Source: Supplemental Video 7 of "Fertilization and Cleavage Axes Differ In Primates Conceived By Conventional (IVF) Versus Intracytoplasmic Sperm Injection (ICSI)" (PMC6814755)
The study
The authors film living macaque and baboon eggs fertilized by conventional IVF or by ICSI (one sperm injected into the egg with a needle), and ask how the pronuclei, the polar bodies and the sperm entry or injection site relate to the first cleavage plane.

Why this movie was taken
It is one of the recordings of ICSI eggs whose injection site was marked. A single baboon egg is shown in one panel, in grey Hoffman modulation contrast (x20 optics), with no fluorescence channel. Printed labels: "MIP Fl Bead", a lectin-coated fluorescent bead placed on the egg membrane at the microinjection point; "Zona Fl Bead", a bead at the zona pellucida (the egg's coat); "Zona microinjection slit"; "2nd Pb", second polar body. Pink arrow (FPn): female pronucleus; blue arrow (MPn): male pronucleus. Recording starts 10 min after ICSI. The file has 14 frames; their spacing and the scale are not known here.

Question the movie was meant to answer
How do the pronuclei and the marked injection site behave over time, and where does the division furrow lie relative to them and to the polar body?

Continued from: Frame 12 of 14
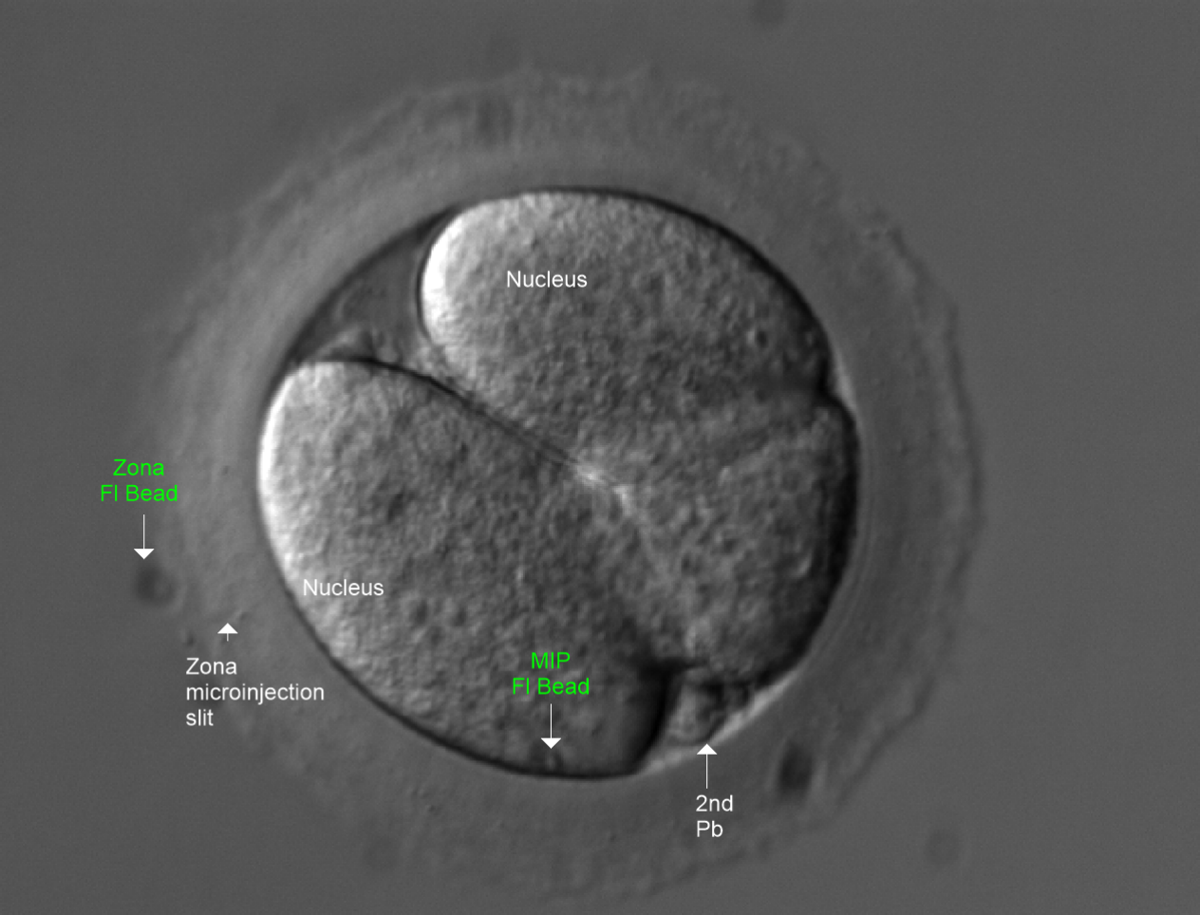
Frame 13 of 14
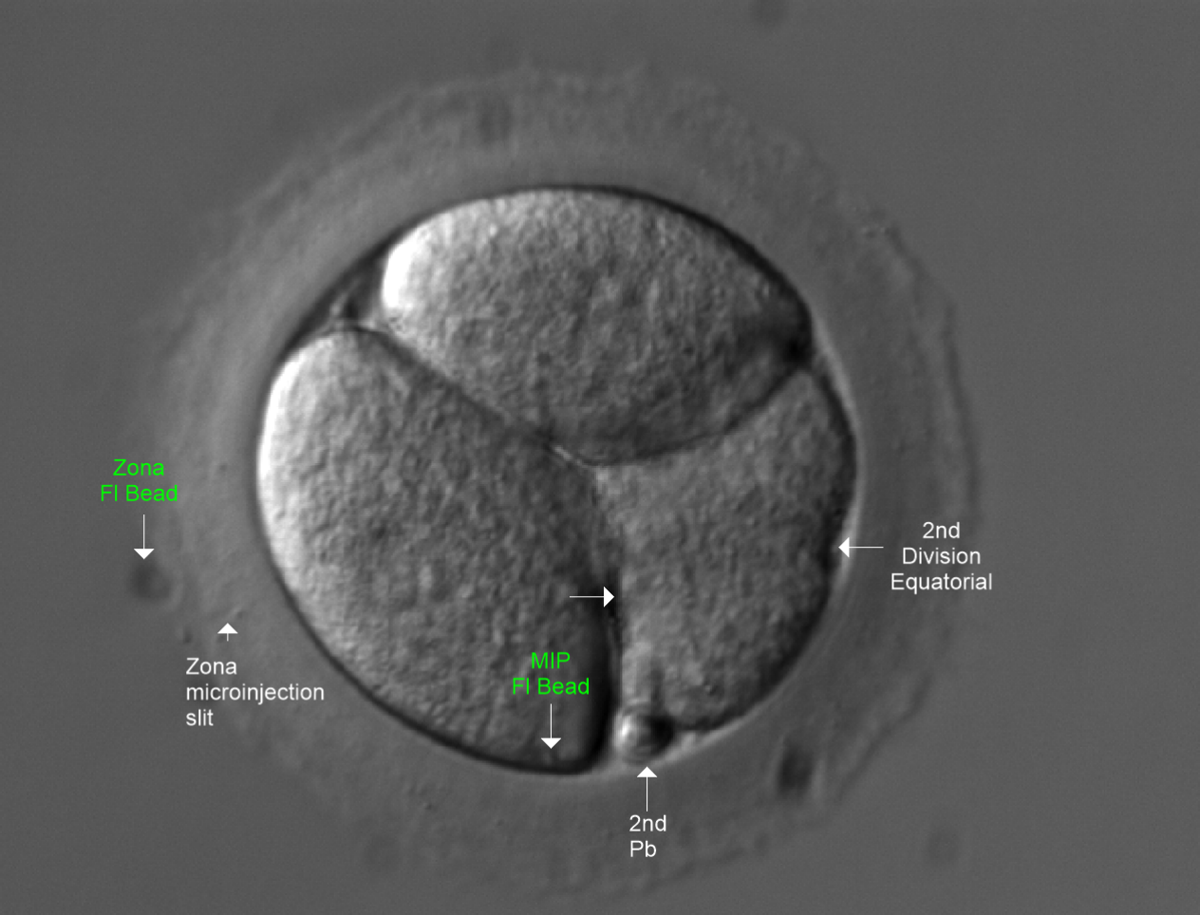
The smaller blastomere now seems to be starting its own second division, following its sister and fitting the asynchrony seen earlier. The authors mark an equatorial plane across it, with one arrow on its outer surface and one on its contact with the bead-bearing cell. Only a slight flattening or shallow notch is visible so far, so an actomyosin furrow is probably just beginning. The plane crosses the cell's long axis, where a spindle aligned with that axis would place it, and misses both bead and polar body.

This cell has also broadened against the zona at both ends, reversing its earlier narrowing, perhaps through mitotic reshaping. The bead-bearing cell's edge has drawn back and the polar body, now compact and round, has followed it. The bead has barely moved, favouring local reshaping over rotation.

The sister cleft has narrowed at the zona and the contacts among the three cells are sharper, suggesting that they are packing together, although focus may contribute.

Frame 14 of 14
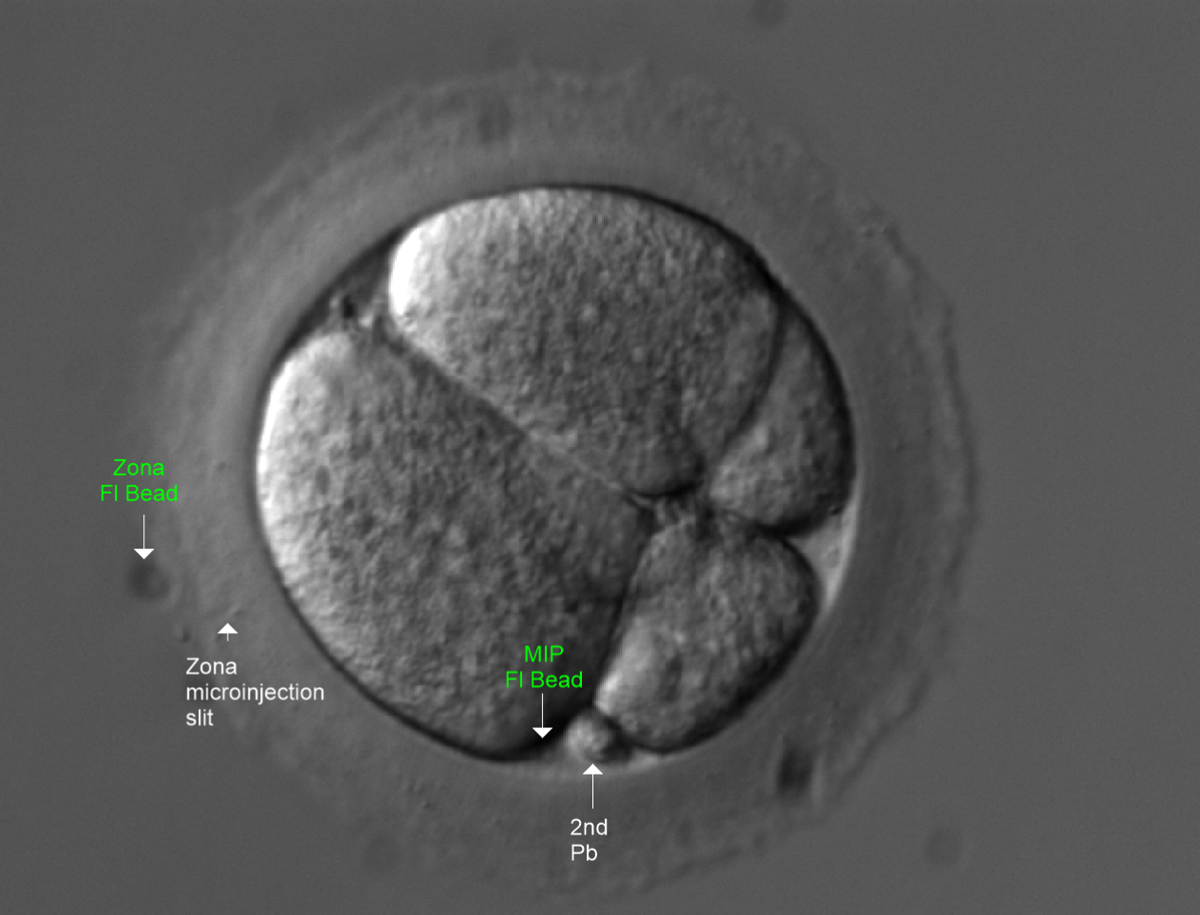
The smaller blastomere has finished its second division, giving a four-cell embryo and confirming that the faint flattening was an early furrow. The cleft, probably closed by an actomyosin ring, crosses the whole cell, though abscission cannot be judged. Its inner end lies nearer the meeting point of the older cells than the authors' arrow predicted, so the plane tilted or the daughters shifted. One daughter shows only half the other's area, but it is partly overlapped by its neighbour. Together they cover roughly a quarter to a third of the area of the pair that divided first, so the first cleavage was probably truly unequal, although overlap inflates the contrast.

As the daughters rounded, they opened a gap at the zona, and both older cells pushed inward toward the new cleft. Small granular material at that junction could be fragments or membrane folds.

The bead-bearing cell has drawn back beside the polar body, which has shifted toward the labelled injection site, pressed by the nearest new daughter. The polar body is thus a mobile landmark by now. The bead itself can no longer be made out at its label, so its last position rests on the authors' arrow. It was off each cleavage plane when that furrow formed, so the injection site did not lie on any furrow in this egg; one egg cannot exclude an indirect influence.

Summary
The sperm activates the egg to finish meiosis, and two pronuclei form. Mitotic spindles then place actomyosin furrows that partition the cytoplasm without growth. That mechanism is known from other work, since sperm signals, spindles and actin are invisible here. Frame spacing is unknown, so only frame order gives the timing. At frame 1, 10 min after ICSI, the egg is round and shows no pronucleus. By frame 2 it has extruded a second polar body, so it has activated, and the pronuclei are labelled close together. By frame 3 a clear, roughly central female pronucleus lies well apart from a faint male one nearer the cortex opposite the polar body, and the egg surface has pulled back from the zona. By frames 4–5 the pronuclei have gone and the egg is furrowing. It has two unequal-looking blastomeres by frame 7 and labelled nuclei by frame 9. The larger blastomere begins dividing by frame 11 and has divided by frame 12. The smaller begins around frame 13, giving four cells at frame 14.

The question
The movie answers this partly. The first furrow forms with one end beside the polar body and about a quarter turn from the injection bead (frames 4–5), and the bead stays off both second-cleavage planes as they form. The male pronucleus was not at the injection site either: at frame 3 its label is roughly 145 degrees around the egg from the bead. The injection site therefore did not lie on any furrow here, but one egg cannot exclude an indirect influence or a fixed offset. In immobilised mouse eggs injected at chosen sites, the first cleavage tended to cross the shorter diameter whatever the injection site (PMC11741683). The bead stays near the zona slit until furrowing, then moves toward the polar body in two main steps (frames 5–8 and 11–12), so its final nearness to the first cleft arose afterwards. The pronuclei separate between frames 2 and 3. The authors report that they had met before, met again and tumbled along the cortex, with the female nearest the surface at mitosis and the furrow starting near its former site and running meridionally. The near-polar-body furrow end fits a meridional plane, but the final pronuclear axis is not among these frames.

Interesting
1. The larger blastomere divides first (frames 11–14). Its two daughters cover about 3.5 times the visible area of the other pair at frame 14, so the inequality is probably real, though overlap and tilt inflate it. In human two-cell embryos the larger cell also divided first in 57 of 83 (PMC11151110). It may inherit more cell-cycle activators or have a higher cytoplasm-to-DNA ratio. Measuring volumes in 3D with a cyclin B reporter, or removing cytoplasm from one blastomere, would test this.

2. The injection bead travels roughly 60 degrees around the embryo while the zona stays put. The blastomere may rotate, its cortex may flow, or the bead may slip after apparently losing contact at frame 3. In the baboon egg of Video 6, two surface beads on one blastomere move by very different amounts after cleavage, so the surface can deform and rigid rotation alone need not explain bead movement. Movement is clear here up to frame 12, but the bead cannot be seen at frame 14. Several membrane beads plus a cortical actin label would separate the causes.

3. A smooth round body appears at furrow onset, stays in the larger blastomere apart from its labelled nucleus, and fades around second mitosis. It is probably a vacuole: its shading is reversed relative to the cell, as expected for watery contents, and a similarly shaded body in the Video 6 egg sits beside both pronuclei and outlasts their breakdown. Its fading could be loss of focus. Live DNA and membrane dyes with z-stacks would identify it and show whether injected medium contributes.

